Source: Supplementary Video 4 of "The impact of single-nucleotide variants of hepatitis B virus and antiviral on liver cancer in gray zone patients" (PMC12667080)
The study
The authors follow patients with chronic hepatitis B, examine single-nucleotide changes in the pre-S/S region of the virus, and express viral genomes carrying such changes in cultured human liver cancer cells to test mitochondria, metabolism and calcium.

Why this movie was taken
It is one of nine movies comparing Huh7 cells transfected with empty vector, wild-type virus or mutant virus. This one is probably the genotype C clone TW1138 carrying variant A293G. Mitochondria are labelled with MitoTracker Red (red). Single panel, live-cell confocal fluorescence. The printed clock runs from 0 to 850 sec; the legend for Video 1 gives 50 frames at 2-min steps, which does not match this clock, so the frame interval is unsure. Scale bar 10 µm.

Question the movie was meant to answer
What shape are the mitochondria in these transfected cells, and how do they move or change over time?

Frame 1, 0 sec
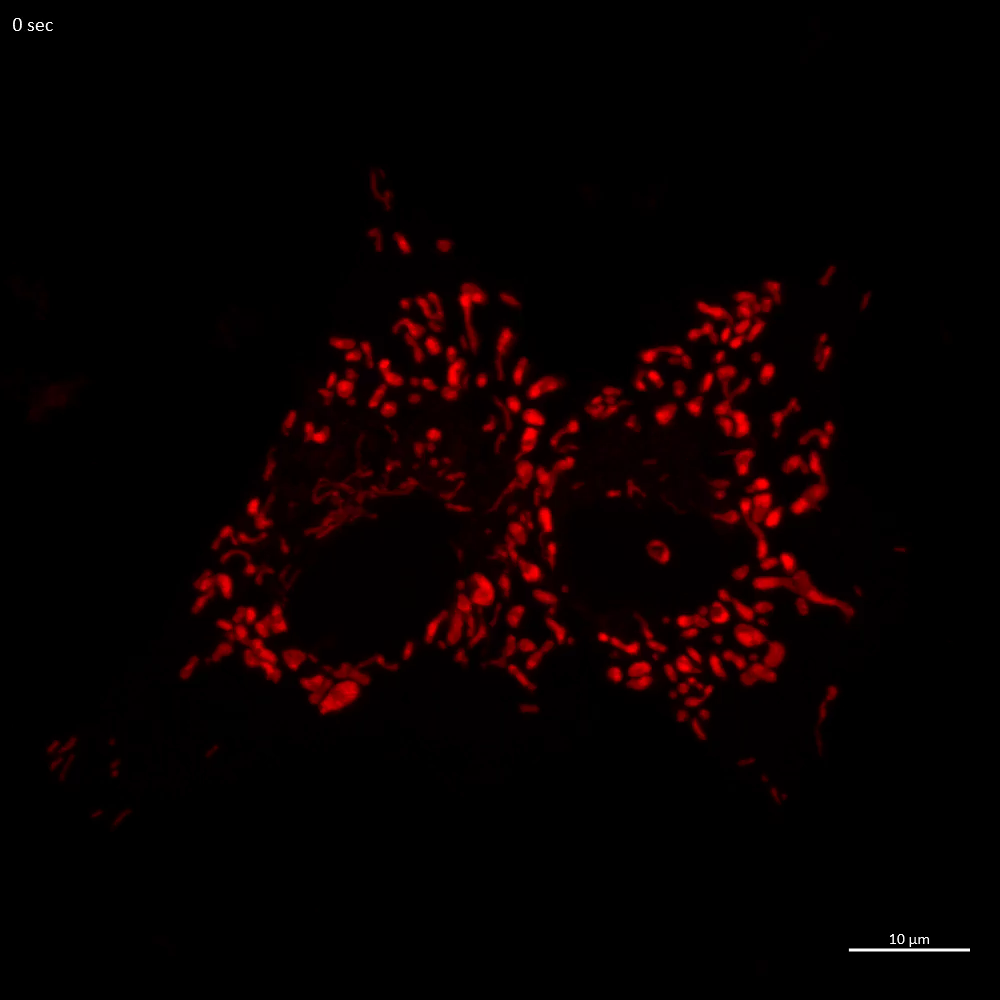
Two neighbouring Huh7 liver cancer cells, probably expressing HBV carrying A293G, hold most of their mitochondria as separate short pieces rather than a connected network. Mitochondria normally keep a balance between fusion (mitofusins, OPA1) and Drp1-driven fission, while motors carry them along microtubules to spread ATP supply and calcium buffering through the cell. MitoTracker Red enters in response to membrane potential, so the stained organelles were probably energised when loaded, although brightness also depends on thickness and focus.

The mitochondria crowd around two unstained nuclei and meet where the cells adjoin. Most are rods or ovals one to two micrometres long and about 0.7 µm wide, while a few rounder ones are 1.2 µm or more across, some with paler interiors; larger patches look like tight clusters. Thin, dim tubules persist above the left cell's nucleus, and slender mitochondria reach into the peripheral extensions, so fragmentation is uneven. One ring-shaped mitochondrion lies within the right nuclear outline, probably in a fold of the nucleus or just above or below it; rings and swelling are known from stressed mitochondria elsewhere.

In other work, wild-type HBV made Huh7 mitochondria fragment and cluster near the nucleus through Drp1 [PMC3855539]. Transfection, dye or light stress could look similar; strong illumination alone swells MitoTracker-stained mitochondria [PMC8161535]. One frame without controls cannot assign the cause. The movie will test whether these pieces move, fuse, divide or swell further.

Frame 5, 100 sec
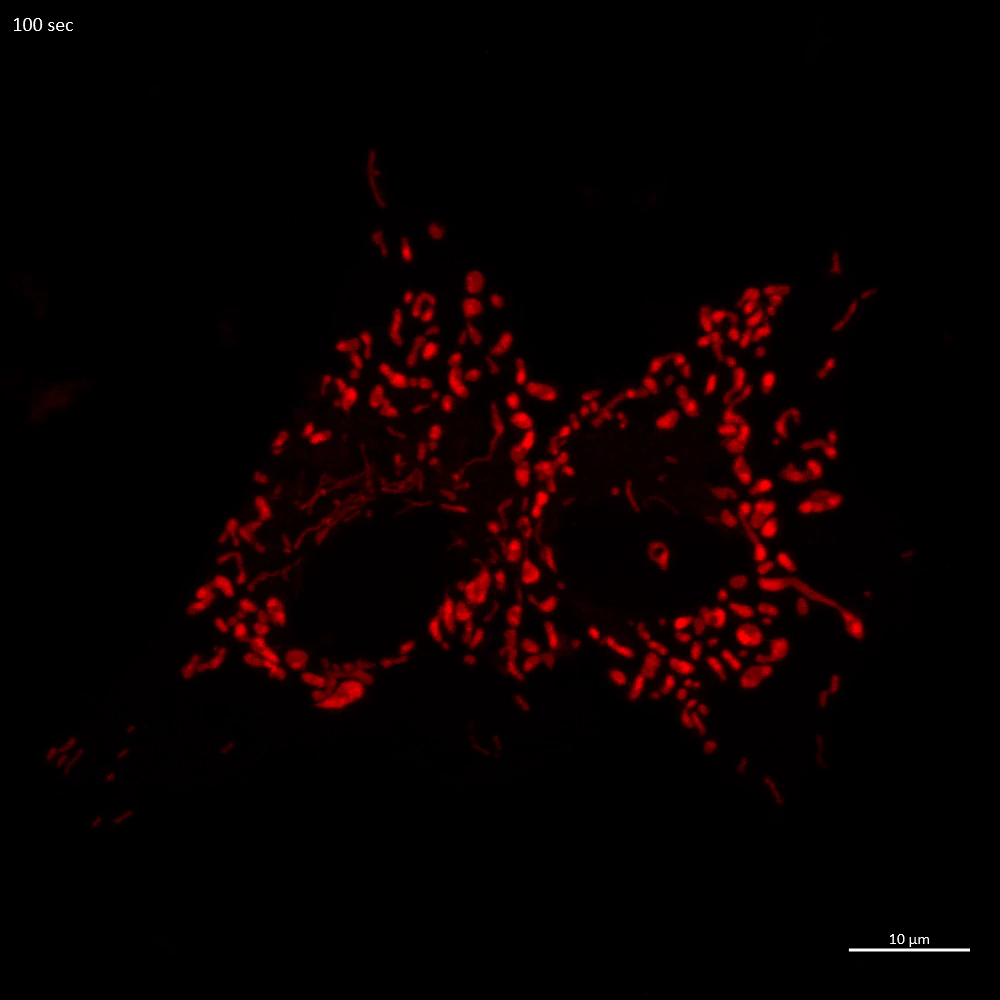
The mitochondria are fragmented but still mobile and deformable: over 100 seconds they shift, bend and change shape, while their distribution around both nuclei holds. In the left cell's upper extension a hooked mitochondrion straightens and reaches almost 2 µm farther out, probably pulled by kinesin along microtubules.

In the left cell, a club-shaped mitochondrion becomes two rounded bodies above short remnants, consistent with fission or with pearling that leaves a thin, unseen bridge. At the right cell's side, a thick tapering mitochondrion narrows to a tube while its outer tip swells and advances, so its contents seem to redistribute outward without the tube breaking. A slender tubule below it shows gaps only in the second 50 seconds, but tilting out of focus could do the same.

A longer tubule near the cell contact might reflect fusion, or a tubule moving into focus. The ring over the right nucleus stays put and gains a short stalk. Swollen mitochondria persist without obvious spread of swelling.

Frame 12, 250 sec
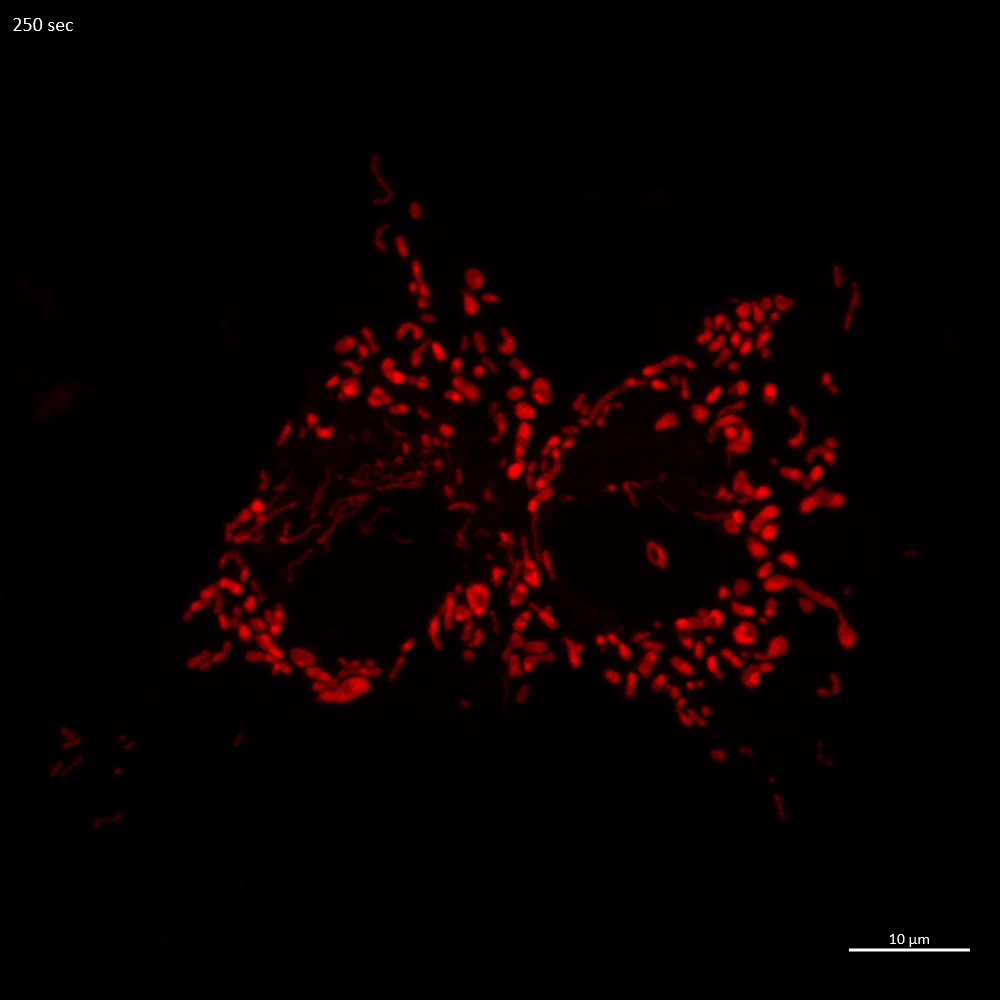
The mitochondria keep remodelling in place, bending, curling and rounding without rebuilding a network or collapsing around the nuclei. In the left cell, the slender mitochondrion stops moving outward and curls at its base while others line up behind it, so transport continues but this one may be tethered or caught between opposing motors. The right cell's tapering mitochondrion stops lengthening at almost 9 µm; its swollen tip swings aside by under 1 µm and its neck thins by 250 seconds, still unbroken. Constriction and stretching could both thin it.

Farther out in that cell's upper periphery, two slender pieces line up end to end at 100 to 150 seconds and form one rod of about 4 µm at 200, a first candidate for fusion. The rod's signal is close to their sum, but end-to-end contact would look the same.

Rounding is local: a swollen mitochondrion beside the left nucleus goes from a lumpy body to an oval with a paler centre, possibly from curling, matrix swelling or cristae loss. Beside the right nucleus, a curled mitochondrion already cupping a rounder body arches more fully around it. The ring stays closed but elongates, and its stalk becomes a pointed end.

The winding tubule near the cell contact shortens stepwise, by fission or leaving focus, and the chain above the right nucleus breaks up and looks continuous again. Staining shows no general loss, arguing against widespread depolarisation, although MitoTracker Red can stay bound after potential falls.

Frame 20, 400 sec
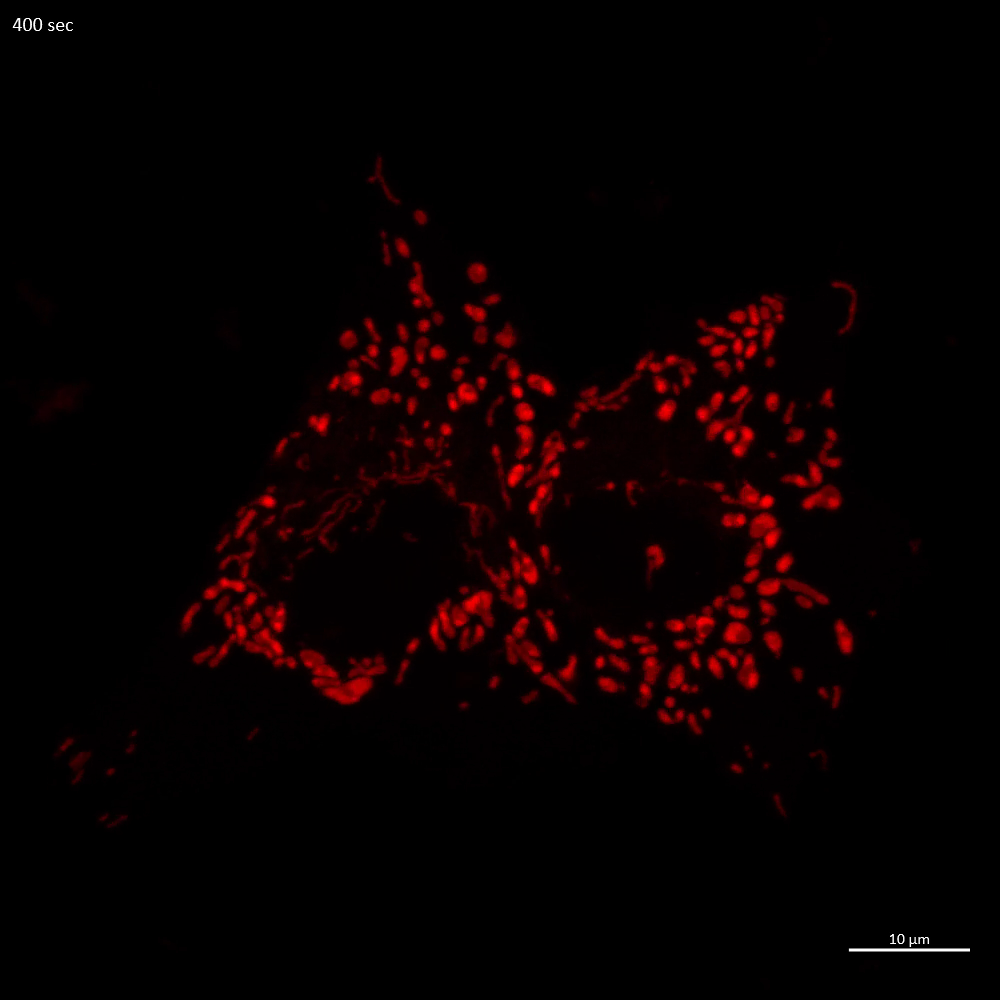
The mitochondria are now dividing and probably fusing too, so the fragmented state seems to be a running balance rather than a standstill. The right cell's tapering mitochondrion gives the clearest division yet: by 300 seconds its swollen tip sits about 1 µm from the stem, where the neck had thinned at 250, and the gap is about 1.5 µm at 400. Drp1 constriction is the likely cause, though an unseen thread could remain. Farther out in that cell's upper periphery, another slender mitochondrion meets the newly formed rod by 300 seconds and the two then appear as one continuous hook, with about the summed signal of both. This is the best candidate so far for mitofusin- and OPA1-driven fusion; close contact alone is possible.

Curled shapes also prove reversible. The ring over the right nucleus becomes a compact curl with a tail about 2 µm long, and the mitochondrion arching around a rounder body unfolds into a branched cluster. Simple bending therefore explains these forms better than permanent damage. Swollen mitochondria persist, and staining shows no general loss.

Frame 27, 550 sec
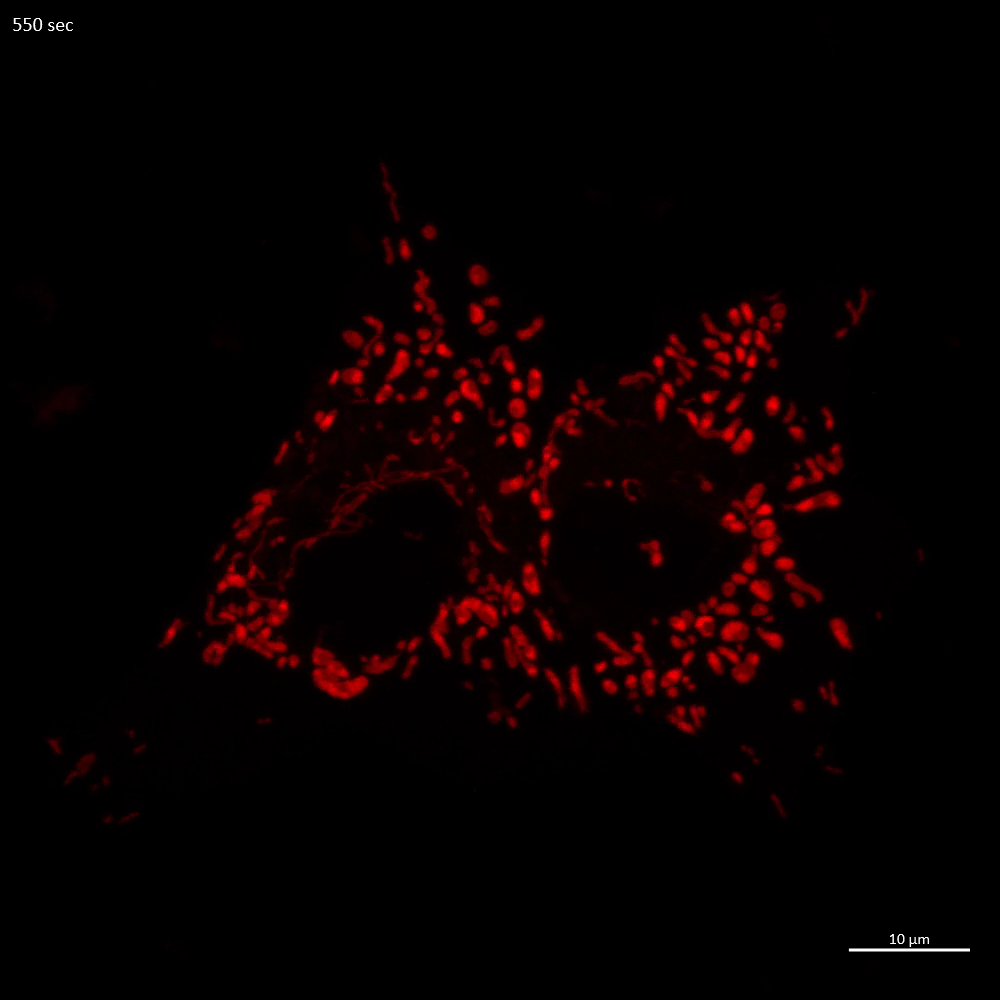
The mitochondria keep exchanging rounded and extended forms, so swelling-like shapes are at least partly reversible here. Beside the left nucleus, the pale-centred oval stretches into an arched rod by 450 seconds, so curling probably made at least part of its roundness. At the right cell's side, a lumpy mitochondrion about 3 µm long draws out into a tapering club of almost 5 µm; motor pulling or redistribution of its contents could do this, and rotation could exaggerate it.

The nearby stem and swollen tip stay apart, strengthening the case for division. By 450 seconds the stem also parts from the bright bulb at its inner end. That bulb had stained more strongly than the stem without a dark gap between them, so this may be a second division or two touching mitochondria moving apart.

The supposed fusion product in that cell's upper periphery is less convincing: the hook becomes branched by 500 seconds, and a small piece then lies beside it. It may have split or refolded, or been overlapping mitochondria all along.

Above the right nucleus, the long chain gives way to short pieces, by fission or leaving focus, while a beaded line forms along the cell contact, perhaps mitochondria queued on microtubules. In the left cell, perinuclear tubules look longer, though focus may contribute, and the extension's forked mitochondrion straightens. Staining remains widespread.

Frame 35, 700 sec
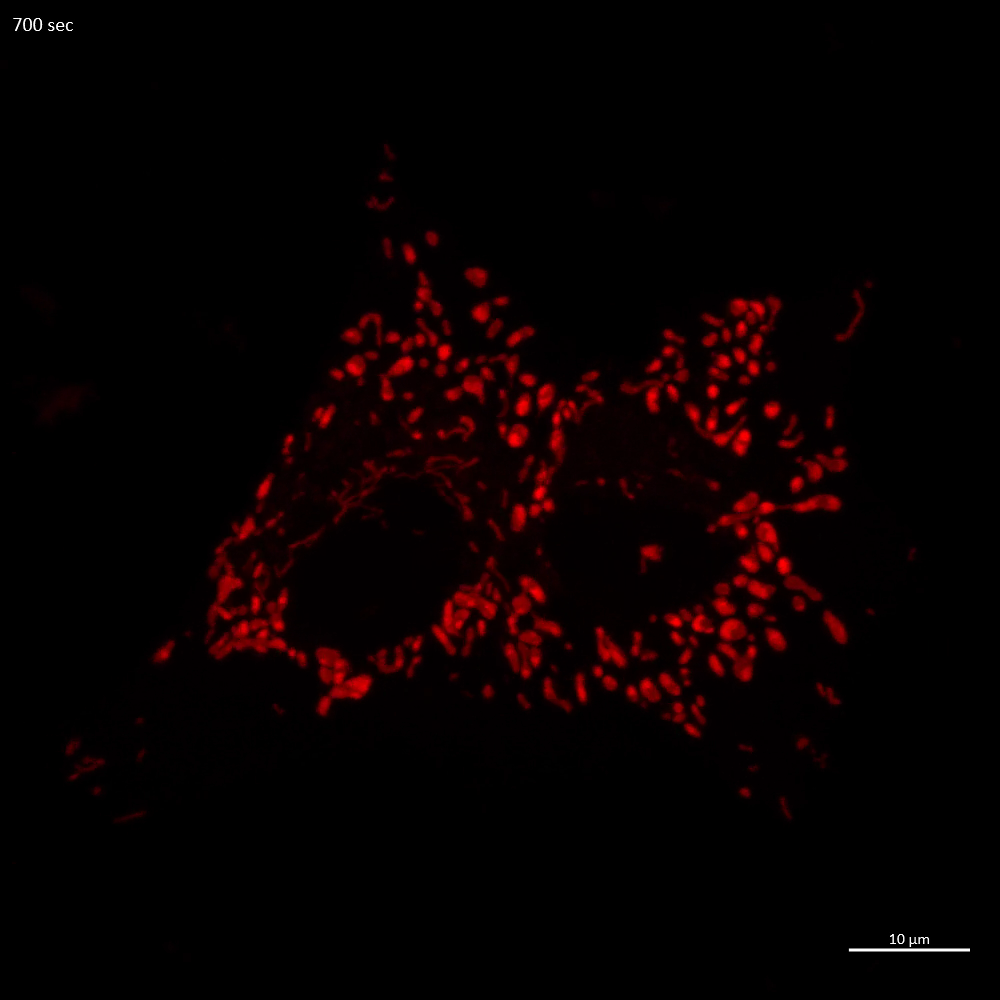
The mitochondria keep changing contacts and continuity in both directions, so the fragmented state still looks like ongoing turnover. In the left cell's upper extension, the slender mitochondrion, about 5 µm long and continuous at first, is already in three pieces by 600 seconds; the inner two touch at 650 and lie apart again at 700. The pieces together keep the parent's signal, so Drp1-driven fission fits better than a tubule waving out of focus, though a thin bridge could escape detection. Below that cell's nucleus, a thick curved mass opens into several lobes, so it was probably at least partly packed mitochondria rather than one swollen organelle.

The left cell's perinuclear tubules align at 600 seconds into an almost unbroken line about 25 µm long around the upper nuclear rim. By 700 it is broken again, so no network recovery lasts; overlapping tubules or a focus change could have made the line look whole.

At the right cell's side, the tapering club's thin tail reaches an inner mitochondrion by 600 seconds, and the connecting line is still present at 700. This may be fusion, a transient contact or overlap. The peripheral hook refolds into one slender curve and takes in the small piece beside it, so its earlier branching was not a lasting split. The queue along the cell contact loosens. Staining remains widespread.

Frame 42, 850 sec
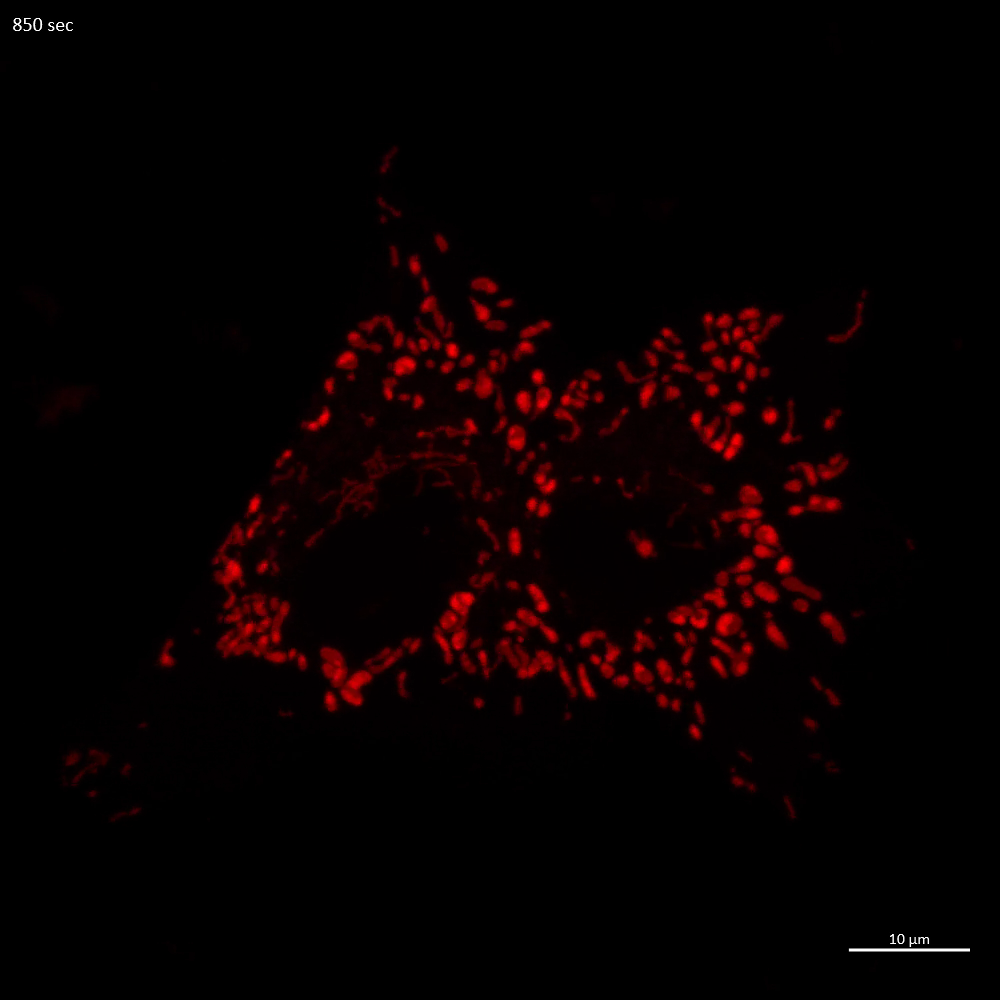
The mitochondria end the recording still fragmented but mobile, with continued local remodelling rather than progressive breakdown or swelling. At the right cell's side, the club's thin line to an inner mitochondrion is still there at 750 seconds and gone by 800, so lasting fusion there now looks unlikely; a passing contact or brief kiss-and-run exchange fits better. By 850 the club's inner end narrows to a dim waist with a small rounded lobe beyond it, perhaps an early constriction, but no separation is seen.

In the left cell's upper extension, the outer two of the three short pieces become one slender mitochondrion by 750 seconds, over 2 µm long at 850, while a dot lies beside the inner piece at the end. They may have rejoined, or been linked by an unseen bridge, so breaks here need not last. Below that cell's nucleus, a cup-shaped mitochondrion opens and lines up with its neighbours, again suggesting bending rather than fixed damage. The compact body over the right nucleus swings its tail from one side to another, probably as its attachments change.

The upper queue at the cell contact scatters and curls, while thin perinuclear tubules persist without spreading. Staining remains widespread, fading by only about a tenth since the start. Companion movies that are probably vector and wild type also show mostly short, mobile pieces, so this shape cannot be attributed to the variant.

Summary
Mitochondria balance fusion (mitofusins, OPA1) against Drp1-driven fission, while motors and tethers on the cytoskeleton place them where ATP and calcium buffering are needed. In these two Huh7 cells the balance already lay toward separate pieces at 0 sec: short rods, ovals and a few rounder bodies crowded around both nuclei, with thin tubules surviving mainly above the left nucleus. The pieces kept bending, curling and shifting by a micrometre or two. The clearest division was in the right cell, where a tapering mitochondrion, whole but thin-necked at 250 sec, had lost its swollen tip by 300 sec; the two parts were still apart at 850 sec. The best fusion candidate was a peripheral hook assembled end to end from three slender pieces between 150 and 300 sec; it branched and shed a small piece around 500–550 sec, then was one slender curve again and stayed largely whole to the end. A line joining a club to an inner mitochondrion lasted only from 600 to 750 sec. Curled and cup-shaped forms opened again, and the packed mass below the left nucleus separated into lobes by 700 sec. Neither network recovery nor collapse followed, widths did not grow, and staining stayed widespread, fading by about a tenth, which bleaching could explain.

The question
The movie answers the descriptive question partly. Shape is clear in every frame: mostly short, separate mitochondria, typically 0.7 µm wide with the roundest mostly 1.2 to 1.7 µm across, slender ones in the extensions and thin tubules above the left nucleus. Movement is mostly local and often reversible, with no sustained long-range transport seen; compare 0, 250, 400 and 850 sec. Fission is well supported once (250 to 300 sec), whereas fusion remains unproven because a single optical section cannot separate joining from overlap or focus change, and images 50 sec apart miss fast events. The movie cannot say whether A293G causes fragmentation. Companion movies that are probably vector and wild type, judged by file order, also show mostly short separate pieces, a little narrower on average than here, but these are only one or a few cells each and the variant's identity is unsure. Many cells scored blind would be needed.

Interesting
1. The left cell keeps thin, dim tubules above its nucleus while thick, short mitochondria surround them, throughout 0–850 sec; at 600 sec they briefly align in an almost unbroken line about 25 µm long around the nuclear rim. They could be a distinct population with different potential or fusion activity. The contrast is certain; its cause is not, since thin tubules look dim anyway. Z-stacks with ratiometric TMRM and photoactivated matrix GFP would test potential and connectivity.

2. The right cell's tapering mitochondrion sheds a swollen end, and by 450 sec a bright bulb parts from its other end, rather than splitting midway. In other cells, division near one end has been linked to mitophagy and midzone division to growth [PMC10998583]. Only the first parting is a secure division, so the link is a guess, and the shed tip persists to the end without visible removal. Labelling Drp1, lysosomes and mtDNA while tracking all parts would help.

3. One mitochondrion stays within the right nuclear outline for the whole movie, changing from ring to curl to compact body with a swinging tail. It may be tethered in a nuclear fold, where it could shape local calcium, or simply lie above or below the nucleus. Its persistence is certain, its depth unknown. Three-dimensional imaging with a nuclear-envelope marker, then electron microscopy, would decide.

